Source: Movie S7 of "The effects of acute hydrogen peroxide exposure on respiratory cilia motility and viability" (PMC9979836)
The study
The author incubates freshly isolated pieces of mouse (C57/BL6) trachea for 10 min in medium containing hydrogen peroxide (H2O2) or in plain medium (sham), washes them, and films the ciliated epithelium 0, 30, 60 or 120 min later. Readouts are the share of ciliated cells with moving cilia, cilia beat frequency, and the fluid flow cilia generate.

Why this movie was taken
It is the 120 min time point of a series. Live, unstained tissue at 37 °C, DIC microscopy, 63x oil objective; no fluorescent marker. 0.50 µm microspheres were added to the medium to make flow visible. Four panels, each labelled with its dose: A 0.1%, B 0.2%, C 0.5%, D 1% H2O2. There is no sham panel here. "120 mins" is time since treatment, not a running clock. Recordings in the study were made at 30 fps (20 s) or about 300 fps (1 s); which was used here, and the playback speed, are not stated. Scale bars 10 µm.

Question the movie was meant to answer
At 120 min after each H2O2 dose, what are the cilia and the microspheres in the medium doing, and does this differ between doses?

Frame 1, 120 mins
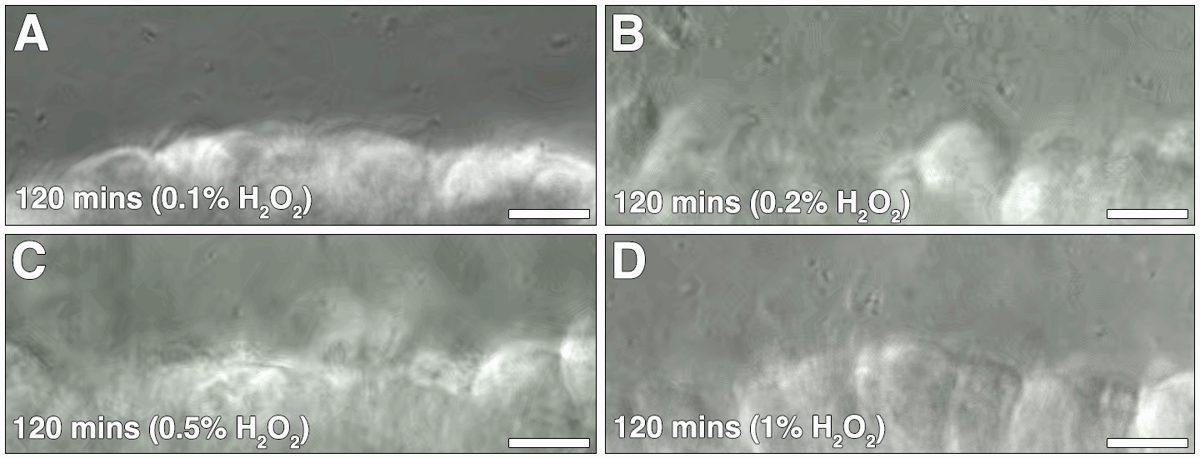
This is the lining of a mouse trachea seen edge-on, where multiciliated cells each carry a dense tuft of motile cilia facing the medium. Inside each cilium, dynein motors burn ATP to slide microtubule doublets past one another, which bends the shaft; coordinated strokes of many cilia normally carry mucus and trapped particles toward the larynx. H2O2 crosses membranes readily, and in other cells it oxidises protein thiols and can deplete ATP, so it could stop the motors, or kill the cells that supply them. The experiment asks what motility remains two hours after a ten-minute exposure, with the microspheres reporting whether any beating still moves fluid.

At 0.1%, the epithelium keeps a fairly continuous, gently domed surface, with fine cilia slanting from it. At 0.2%, one cell bulges well into the medium, and at 0.5% the border is ragged, with hazy material above it that may be mucus or shed cell debris. At 1%, cells are swollen-looking with conspicuous lateral borders, yet a faint ciliary fringe persists, so cilia have not all been lost. Bulging could reflect oxidative injury, but also dissection or cell type, and there is no sham here. One frame cannot show which cilia beat or whether the beads are carried or merely jiggling.

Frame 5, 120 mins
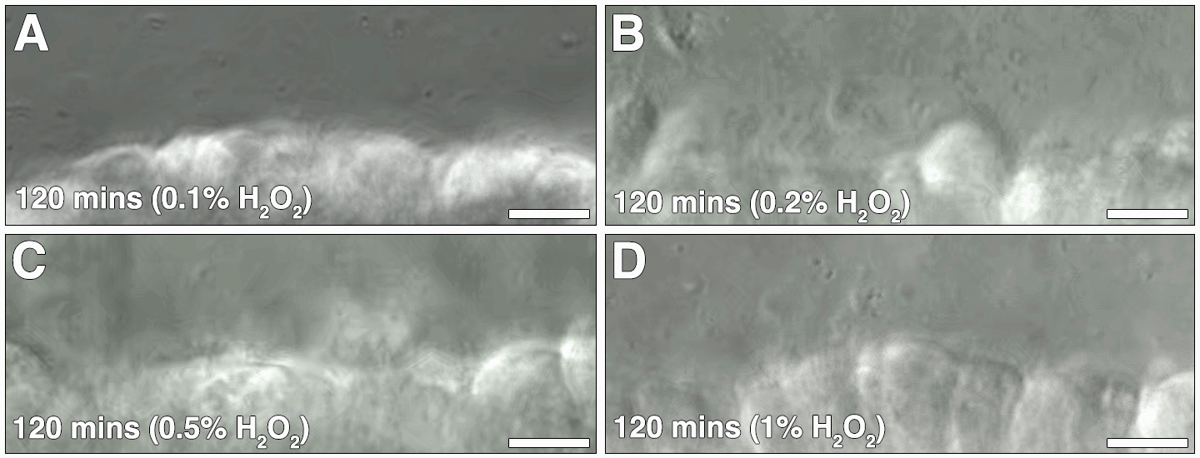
At three of the four doses, ciliated cells probably still have working dynein motors two hours after exposure. At 0.1%, the cilia along the domed surface change posture from frame to frame over still cell bodies, and the beads in the medium all shift the same way, about 1 µm in these few frames. That shared direction already suggests flow rather than diffusion. At 0.5%, the fringe over the broad dome, beneath the haze and on the neighbouring fold changes at least as strongly as at 0.1%, which fits beating in several places, yet the medium above it does not advance.

At 0.2%, a soft, curved piece of material drifts about 2-3 µm toward the bulging cell, while fine texture flickers along the surface upstream of that cell. At 1%, the fringe is as still as the cell bodies and the bead cluster stays nearly where it was, as expected if cilia are present but stalled, whether from damaged motors, lost ATP or cell death. Without frame timing, beat frequency remains unknown.

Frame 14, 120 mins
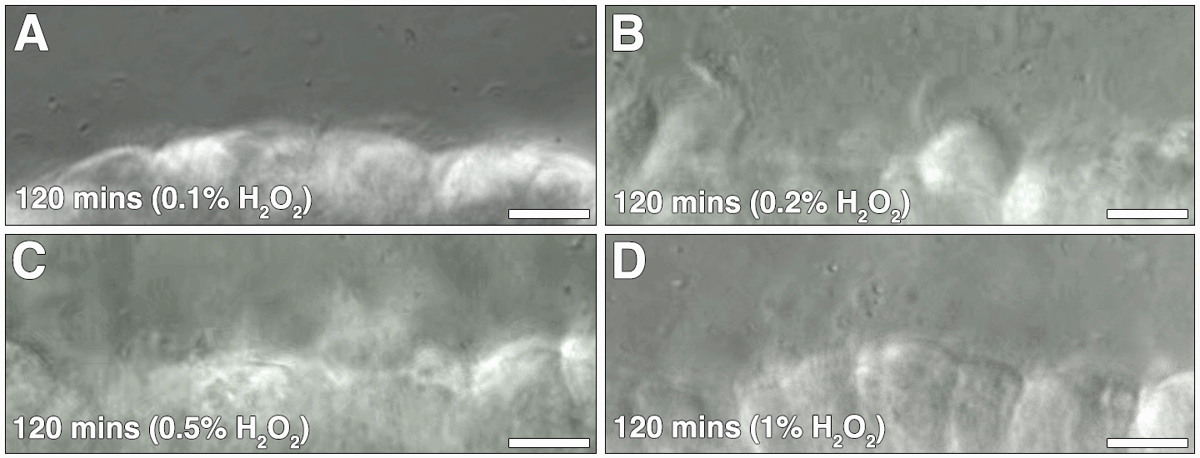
At 0.2% H2O2 the medium over the epithelium is clearly moving, so some cilia in this tissue are probably still doing work. A soft, curved piece of material, perhaps mucus or shed cell debris, travels about 10 µm toward the bulging cell while that cell stays put. A second, strand-like piece upstream first hangs almost still, then shifts about 4 µm the same way while sinking by a similar distance. Two objects at different heights travel at different speeds, with the one nearer the surface faster, as expected if the push comes from the epithelium rather than from uniform drift of the medium. I cannot resolve individual strokes.

At 0.1%, cilia again change posture over stationary cells and beads shift together by roughly 2 µm, so beating and flow go together there. At 0.5%, the fringe keeps changing over fixed cells, but beads and haze make no net travel. At 1%, the bead cluster only jiggles around nearly the same place, consistent with Brownian motion over stalled cilia.

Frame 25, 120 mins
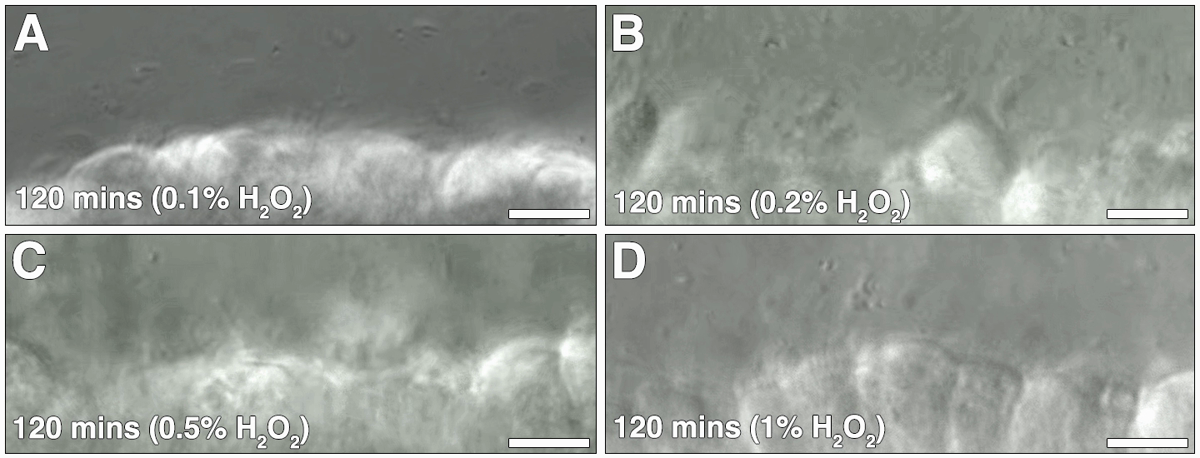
At 0.2% H2O2, the medium carries its load past the bulging cell, which makes sustained flow from surviving cilia more likely. The soft, curved piece crosses the cell's crown and reaches its far side, about 10 µm further on, advancing fairly steadily without reversing. That rules out a tuft rocking on the cell and shows that the bulge neither traps the piece nor blocks the stream. The strand-like piece follows, gaining speed to cover about 8 µm as it sinks a further 4 µm or so, then blurring. Fluid sinks upstream of the bulge and rises beyond it, so no single drift of the medium explains the paths; cilia near the bulge drawing fluid in and throwing it out would.

At 0.1%, cilia keep shifting over stationary cells and beads advance together, one of them by 3-4 µm. At 1%, the bead cluster makes only small shifts over a quiet fringe. At 0.5%, the fringe goes on changing over fixed cells while the haze and the beads above it stay put, so movement there still comes without propulsion.

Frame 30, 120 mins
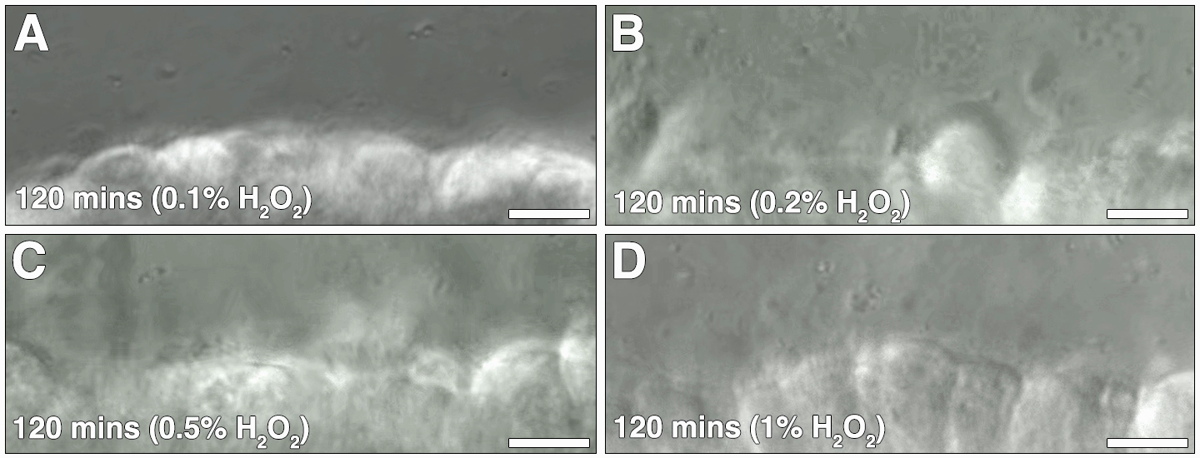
At 0.2% H2O2 the stream brings its next load in toward the bulging cell. The strand-like piece seems to speed up as it nears the surface, breaks into variable fragments, and dark material then stands against the cell's upstream flank; this is probably the same load, although its shape changes too much to be sure. Fine, parallel, hair-like lines show at times on the crown and downstream shoulder and may be cilia, but flicker is stronger along the surface just upstream of the cell, a more likely source of the push. I follow no full stroke. A small speck above the crown and the curved piece beyond it both move about 5 µm downstream, the piece rising slightly.

At 0.5%, the fold beside the domed cell sharpens and fades, and the base of the haze and the broad dome's fringe change in place, which fits beating tufts without any advance of the medium. At 0.1%, beads shift together by 1-2 µm in one direction; at 1%, they still only jiggle over a quiet fringe.

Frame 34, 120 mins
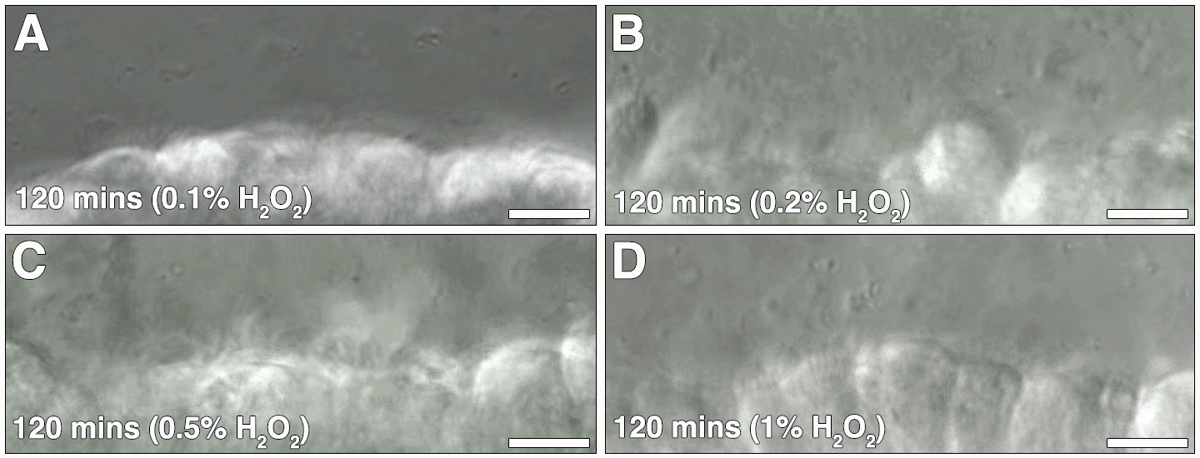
At 0.2% H2O2, flow now carries a second load over the bulging cell. The dark material on its upstream flank reaches the cell's edge, then slides across its face by roughly 5-7 µm without reversing, making the cell look split while its rounded outline holds. This is more likely passing mucus or debris, probably the earlier strand, than a cell breaking open. The load crosses the cell faster than the medium moves higher up, which suits propulsion close to the surface better than drift. The curved piece ahead fades, probably leaving focus.

At 0.5%, hair-like projections on the broad dome rise into clearer view, and the neighbouring rounded fold blurs and returns ragged. Fixed cells beneath a fringe that changes every frame make beating likely, though a nearby speck stays almost in place, so propulsion is lacking. At 0.1%, cilia keep shifting over still cells and beads advance together by a little under 1 µm; at 1%, fringe and beads remain quiet.

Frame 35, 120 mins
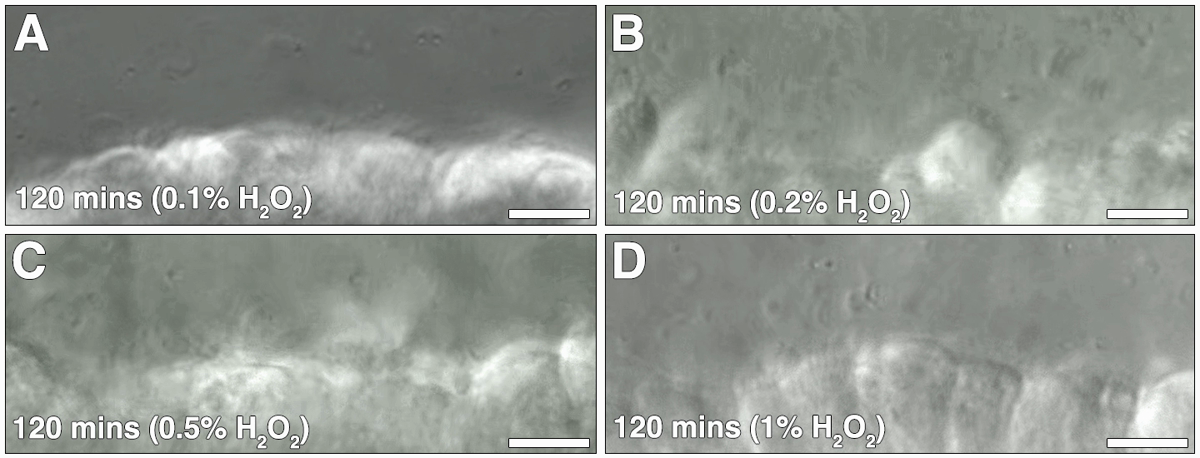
At 0.2% H2O2, the bulging cell comes through the passage of its load intact. The dark band that seemed to split it has left the upstream part of its face, and a single, rounded cell remains in the same place with only streaky shading toward its downstream side. This strengthens the reading that mucus or debris was sliding past and weakens cell rupture as an explanation. The load's shift downstream extends the one-way transport, although its outline is blurred.

At 0.5%, the hair-like projections on the broad dome now lie low or leave focus, and the neighbouring fold loses its sharp outline while the cell bodies stay fixed. Rising and then disappearing from one frame to the next suits beating cilia, but the nearby speck shifts less than about 1 µm, so any beating there is not visibly moving fluid. At 0.1%, the fringe again changes over still cells and several beads step the same way by up to about 0.5 µm; at 1%, beads jiggle over a quiet fringe.

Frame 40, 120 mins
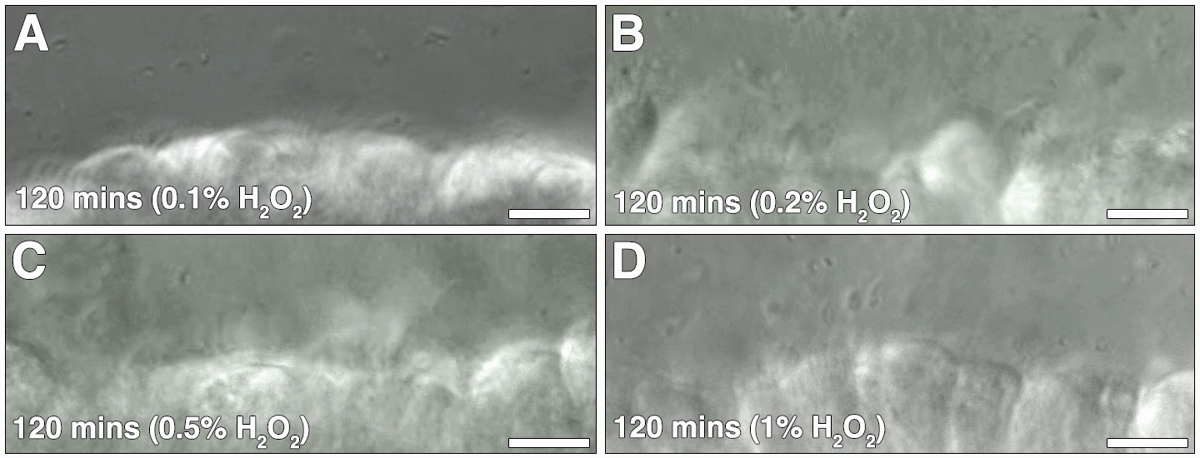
At 0.2% H2O2, the passing load clears the bulging cell and continues downstream. The shading on the cell's downstream side darkens along its flank, spreads away from it, then resolves into a textured, strand-like piece about 3-5 µm beyond the edge, near crown height. The piece is probably mucus or debris turning or returning to focus, though newly arriving material cannot be excluded because the contrast blurs midway. Around it, fluid sinks on the upstream side, runs fastest along the surface and rises beyond the cell, so the push comes from the epithelium rather than from drift; no stroke is resolved on the cell, which stays rounded and in place.

At 0.5%, the neighbouring fold passes from ragged back to rounded and the dome's edge sharpens. This recurrence fits cilia moving through focus, yet the nearby speck again barely moves, so motion and propulsion are probably uncoupled there. At 0.1%, the fringe still shifts and beads advance together by about 1 µm; at 1%, fringe and bead cluster remain essentially stationary.

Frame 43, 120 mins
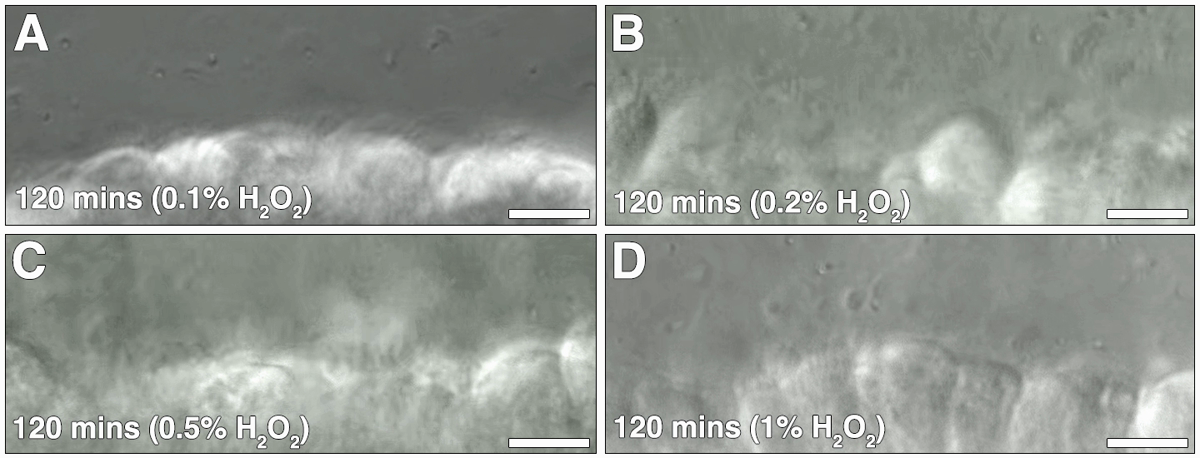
At 0.5% H2O2, cilia are very probably beating, because the border keeps changing in a repeating way over still cells. The fold beside the broad dome has gone from rounded to ragged, back to rounded and then ragged again, and fine, hair-like lines end up standing in a comb along the border between them. Tufts swinging through the focal plane would do this, whereas swelling or drift would not reverse so quickly. The change is complete from one frame to the next, so this is too fast to count as a frequency. The nearby speck shifts only about 1-2 µm and the medium as a whole does not advance, so effective propulsion is lacking; too few active cilia or poor coordination are possible reasons.

At 0.2%, the strand-like piece beyond the bulging cell fades, probably by leaving focus, while other specks in the medium keep moving downstream and the cell stays whole. At 0.1%, the fringe keeps changing posture while beads advance together by nearly 1 µm. At 1%, the beads only jiggle over a quiet fringe.

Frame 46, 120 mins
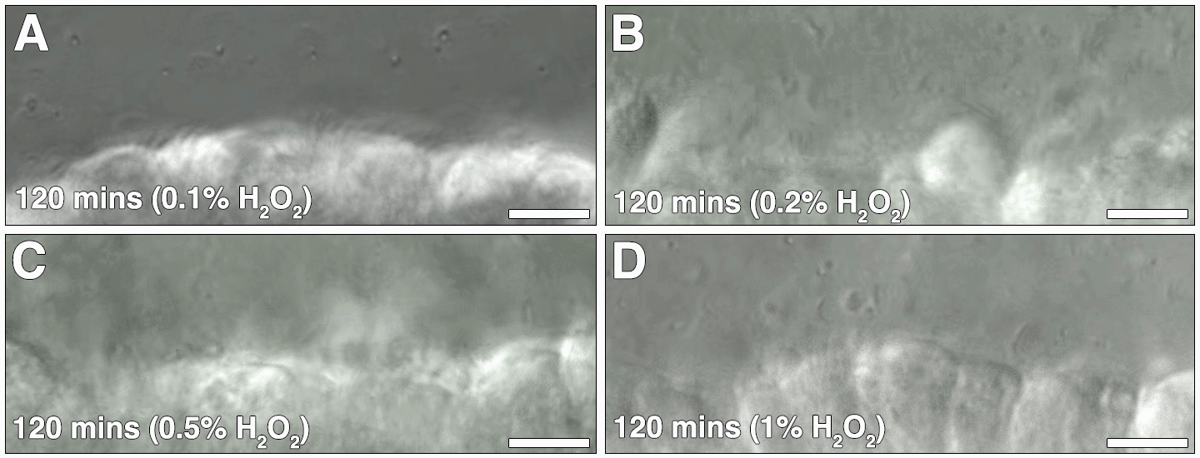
At 0.5% H2O2, the cilia between the domed cells very probably still bend back and forth, so dynein-driven sliding persists in this patch. The upright comb leans over, stands up again, and then breaks into rounded, blurred tufts, while the cells beneath stay fixed. A posture that returns within so few frames fits beating better than drift or swelling. The lower edge of the haze changes along with the tufts, but its upper part stays over the same cells and the nearby speck shifts by less than about 1 µm, so this movement is not visibly carrying fluid. The haze may be mucus loading the tips, but that is a guess.

At 0.1%, slanting cilia again change posture and beads advance about 1 µm in a common direction. At 0.2%, the bulging cell stays intact and no single large load can be followed, but fine specks keep moving downstream, sinking before the bulge and rising beyond it, so transport continues. At 1%, the fringe stays quiet and beads remain nearly in place.

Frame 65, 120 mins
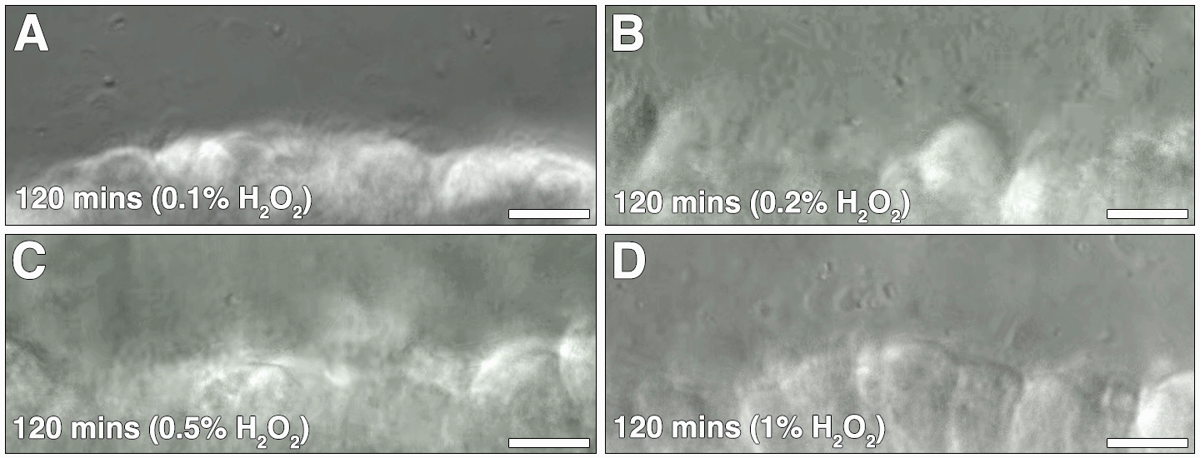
At 0.1% H2O2 the epithelium is moving fluid, so its cilia most likely still convert ATP into coordinated strokes. One bead near the surface advances about 9-10 µm and another, well separated and higher, about 7 µm, both in the same direction without reversing and both rising by roughly 3 µm; other beads go the same way by 4-6 µm. Diffusion would not align them all, and the fringe keeps changing posture over still cells.

At 0.2%, a bead upstream of the bulging cell travels a similar distance steadily downstream, and a speck over the crown follows by about 5 µm. Darker material beyond the cell lifts away from the surface, so flow there rises past the bulge, after sinking on the approach; uniform drift would not bend this way.

At 0.5%, the fold's fringe again sharpens and blurs under stationary haze, without visible transport. At 1%, beads only jiggle over a quiet fringe, so the contrast with the two lowest doses is now clear.

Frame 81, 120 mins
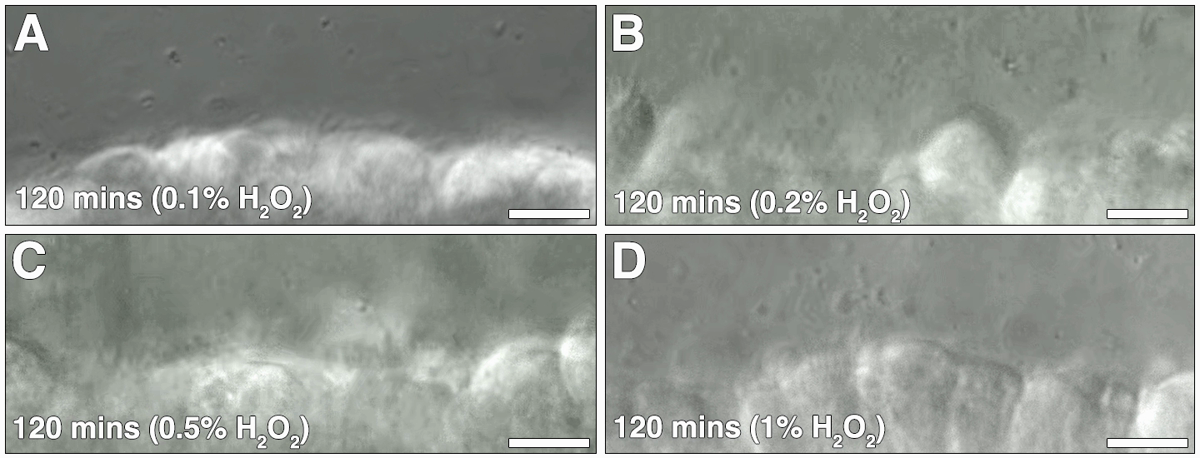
At 0.1% H2O2, the epithelium keeps driving the medium one way, so most of the transport machinery probably still works. The bead followed earlier advances a further 8 µm or so over the dome in the same direction and rises about 3 µm, without reversing, while new beads enter from upstream along a fringe that keeps shifting over still cells. Bead arrival and onward travel fit a sustained stream, although drift is not excluded.

At 0.2%, a clump of specks passes above and beyond the bulging cell's crown, moving downstream and slightly upward; it may be the earlier bead, but its shape changes too much to be sure. The cell stays whole.

At 0.5%, the fold's fringe alternates between sharp and blurred, and hair-like strands show beneath the haze. A bead comes into focus within that haze only at the end, so it reveals neither flow nor trapping yet. Motion without demonstrated propulsion still fits best. At 1%, beads jiggle locally over a quiet fringe.

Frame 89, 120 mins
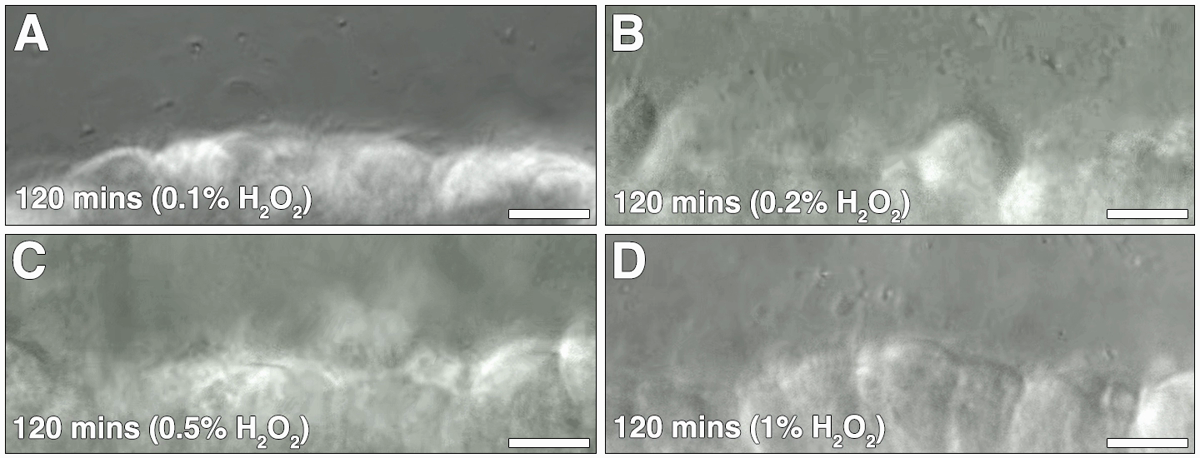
At 0.5% H2O2, cilia between the domed cells are probably still beating but may only stir the medium locally without carrying it along the epithelium. The bead that had come into focus within the haze shifts about 2 µm, partly along and partly toward the surface, and is then lost from view. Local stirring, sinking within loose mucus or Brownian motion could each do this, and no other bead shows a sustained advance. The fold turns from ragged to a sharply outlined tent and back to ragged over fixed cells, which again fits a tuft swinging through focus, while the upper haze stays in place.

At 0.2%, the clump above the bulging cell moves another 5 µm or so downstream and loosens into separate specks, so it is probably loosely held beads or debris riding the flow. At 0.1%, beads well above the surface advance about 2-3 µm the same way, so transport continues there. At 1%, beads shuffle or change focus without a shared direction over a quiet fringe.

